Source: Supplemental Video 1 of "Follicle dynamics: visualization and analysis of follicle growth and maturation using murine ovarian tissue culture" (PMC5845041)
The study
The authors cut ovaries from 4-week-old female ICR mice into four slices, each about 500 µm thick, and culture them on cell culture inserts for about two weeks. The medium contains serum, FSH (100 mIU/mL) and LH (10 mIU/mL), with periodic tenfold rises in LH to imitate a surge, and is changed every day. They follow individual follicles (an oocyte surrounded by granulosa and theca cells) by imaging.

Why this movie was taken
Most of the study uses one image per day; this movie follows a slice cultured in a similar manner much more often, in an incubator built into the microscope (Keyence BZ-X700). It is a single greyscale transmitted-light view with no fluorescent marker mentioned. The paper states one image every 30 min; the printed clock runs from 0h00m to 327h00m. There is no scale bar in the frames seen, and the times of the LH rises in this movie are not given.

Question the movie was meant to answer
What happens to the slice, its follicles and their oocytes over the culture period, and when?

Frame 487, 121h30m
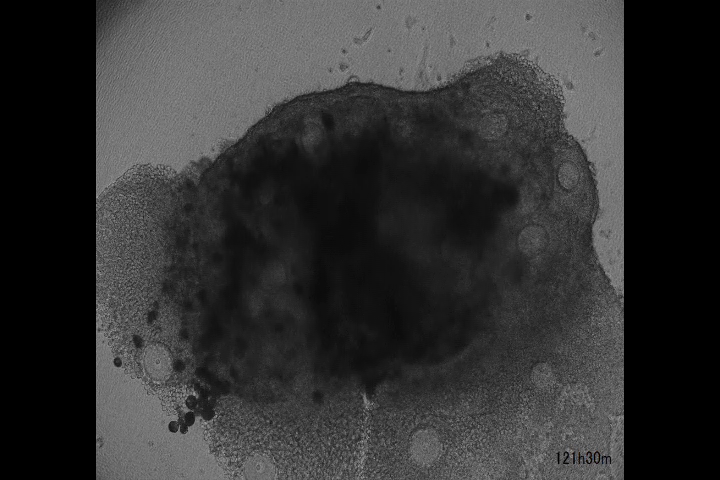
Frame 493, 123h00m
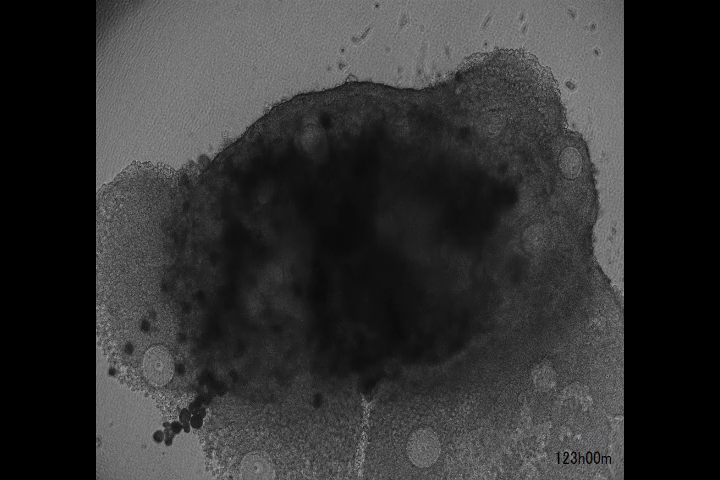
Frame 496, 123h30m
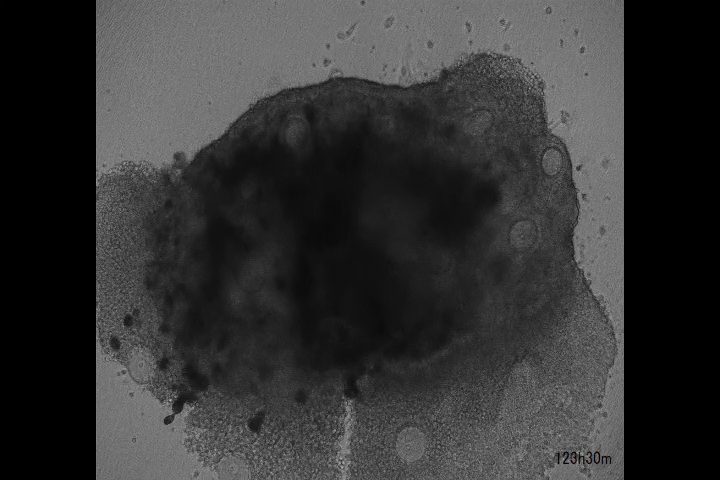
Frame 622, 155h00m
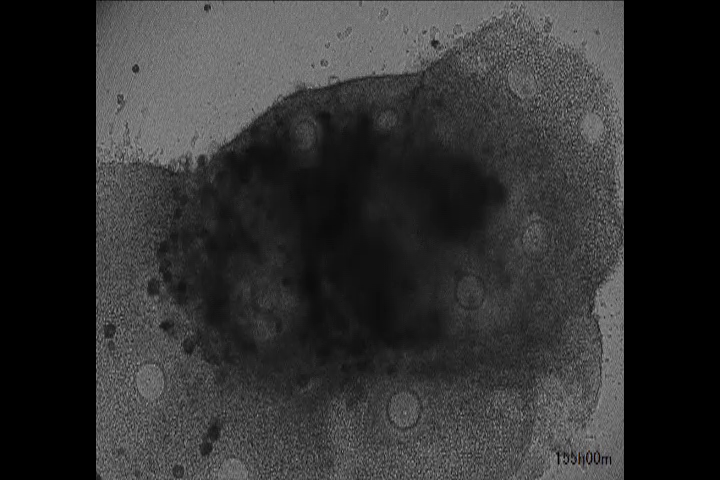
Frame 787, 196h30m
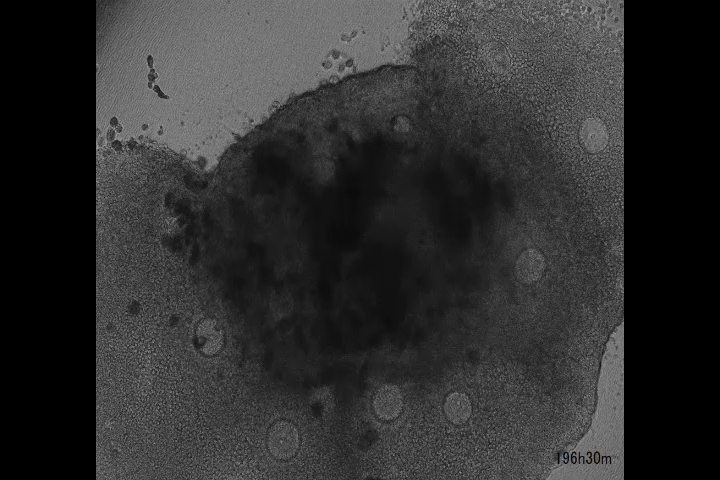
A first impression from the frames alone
Released oocytes may keep a germinal vesicle for days. Seen: a small ring with a central dot stays readable in the third oocyte from about 121 h to at least 155 h. The second oocyte shows a similar, off-centre pair near 192-202 h. Known: in mice, the germinal vesicle normally breaks down within hours of an LH surge or of removal from the follicle. Inference: follicle opening may be uncoupled from meiotic resumption, either because expulsion was mechanical or because the surrounding granulosa sheet keeps the oocyte arrested. The second possibility would be unusual. A vacuole, or a nucleolus-like body in an arrested or dying oocyte, is an alternative.

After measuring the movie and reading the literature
Expelled mouse eggs keep a nucleolus-like ball for days
In one cultured mouse ovary slice, two of four tracked eggs pushed out of their follicles kept a single nucleolus-like ball in view for about two days or more, which suggests, but does not prove, that they left without starting their final division.

The decisive tests are missing: no DNA or nuclear-envelope marker, no focus series, and no recovery of these oocytes. The movie can show a body that lasts; it cannot prove a nucleus.

A mouse oocyte waits in its follicle with an intact nucleus, the germinal vesicle, which normally dissolves within hours of an LH surge or of removal from the follicle (established knowledge). The first reader saw a ring with a dot in two expelled oocytes and proposed that the nucleus persists for days.

The dot is real. It was seen at some time in 4 of 4 tracked oocytes of this one slice, and in 2 of 4 it was followed for two days or more soon after release without a long gap. In the third oocyte it runs from 119 to about 179 h; 34 of 79 images at 118-178 h pass a threshold that 5% of a dot-free interval passes. In the first oocyte it runs from 118 to 166 h. The second shows it at 109-121 h and 178-202 h, with the frame edge cutting it between. Because the dot is off-centre and shifts, a lens spot or dust is unlikely.

Much also speaks against a simple story. Early single images of the third oocyte are weak (2/15 and 4/16), an earlier detector gave no bright excess there, the first oocyte has no detections for 60 h, and the fourth has no dot until about 260 h. Later dots need not be the same body.

The ring is mostly optical. A dark core with a bright halo at 119-123 h becomes a bright core with a dark ring after a focus step, as one refractile sphere would. The authors' sharper still of this slice shows one sphere about a seventh of the oocyte's width, with no clear envelope. Size and singleness fit a nucleolus-like body, and by eye it is present before or at expulsion in 3 of 4 oocytes, although the third is hidden around its release. I put a persisting germinal vesicle at about 62%; a vacuole or a dying oocyte's body is the main rival.

The paper already counts 15 of 88 as released at this stage and calls the extrusion premature; a review describes such release in flat culture. What is left as new is only the multi-day view in the sheet. What holds the arrest, if it is arrest, is untested; premature mechanical expulsion would suffice.

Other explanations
1. Vacuole, lipid drop or body in a dying oocyte: about 22%. For: bright field cannot separate these. Against: one per oocyte, NLB-like size, present before or at expulsion in 3 of 4, outline intact for days.
2. Early GV, later replaced by another body (after GV breakdown, spontaneous activation with a pronucleus, or degeneration): about 11%. For: oocyte 1 has no detection for 60 h (178-238 h) and its dot returns off-centre; oocyte 3 is hidden around release. Against: the gaps go with poor visibility; the fourth oocyte's dot appears near a focus change, about 265 h.
3. Optical artefact (lens spot, dust, compression): about 5%. For: the ring inverts with focus; weak single-image scores. Against: off-centre, shifting dot; no dot in a similar oocyte at 142-200 h; seen in the sharper ESM 2 still.
Active arrest by the granulosa sheet is a possible cause of persistence, not a rival for the dot's identity; untested.

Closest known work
Nearest: PMC5845041 (opened, source): same system, GV-stage extrusion counted (15 of 88) in isolated oocytes. What is left as new: a multi-day view of the nucleolus-like body in oocytes left in the sheet.
PMC2967553 (opened at passages): review; in flat culture granulosa cells migrate away, with premature release and eventual degeneration of the oocyte. Same kind of release, no nuclear time course in those passages.
PMC7253941 (opened at passages): 40-h time-lapse of GV-stage oocytes from cultured mouse follicles; oocytes isolated, not left in a sheet.
PMC8082495 (opened at passages): nucleolus-like body in living mouse GV oocytes; helps identification; isolated, drug-arrested oocytes.
PMC4040237 (opened at passages): complexes released after hCG; no nuclear follow-up in those passages.
PMC6646305 (not opened, abstract opening only): granulosa NPPC maintains arrest; a possible mechanism, not tested here.

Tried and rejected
Ring as nuclear envelope: rejected, the halo is about 3 px in radius and inverts at the focus step. The inversion was measured well in oocyte 3 only; oocyte 2 was cropped by the frame edge. Lens spot: judged unlikely from off-centre, shifting positions and the dot-free interval. First peak detector: weak near the oocyte edge and gave no bright excess in oocyte 3 at 112-158 h; replaced by a core-minus-ring score, whose null is a single oocyte. Persistence for a week: dropped as a claim because of gaps. Dot inside the follicle: seen by eye only, never scored against a null. Comparing oocyte 1's follicle with Fig. 2b: dropped, no scale bar and area not measured. Eight literature searches found no days-long GV follow-up in place; they match words in titles and abstracts of open papers, so absence is weak evidence.

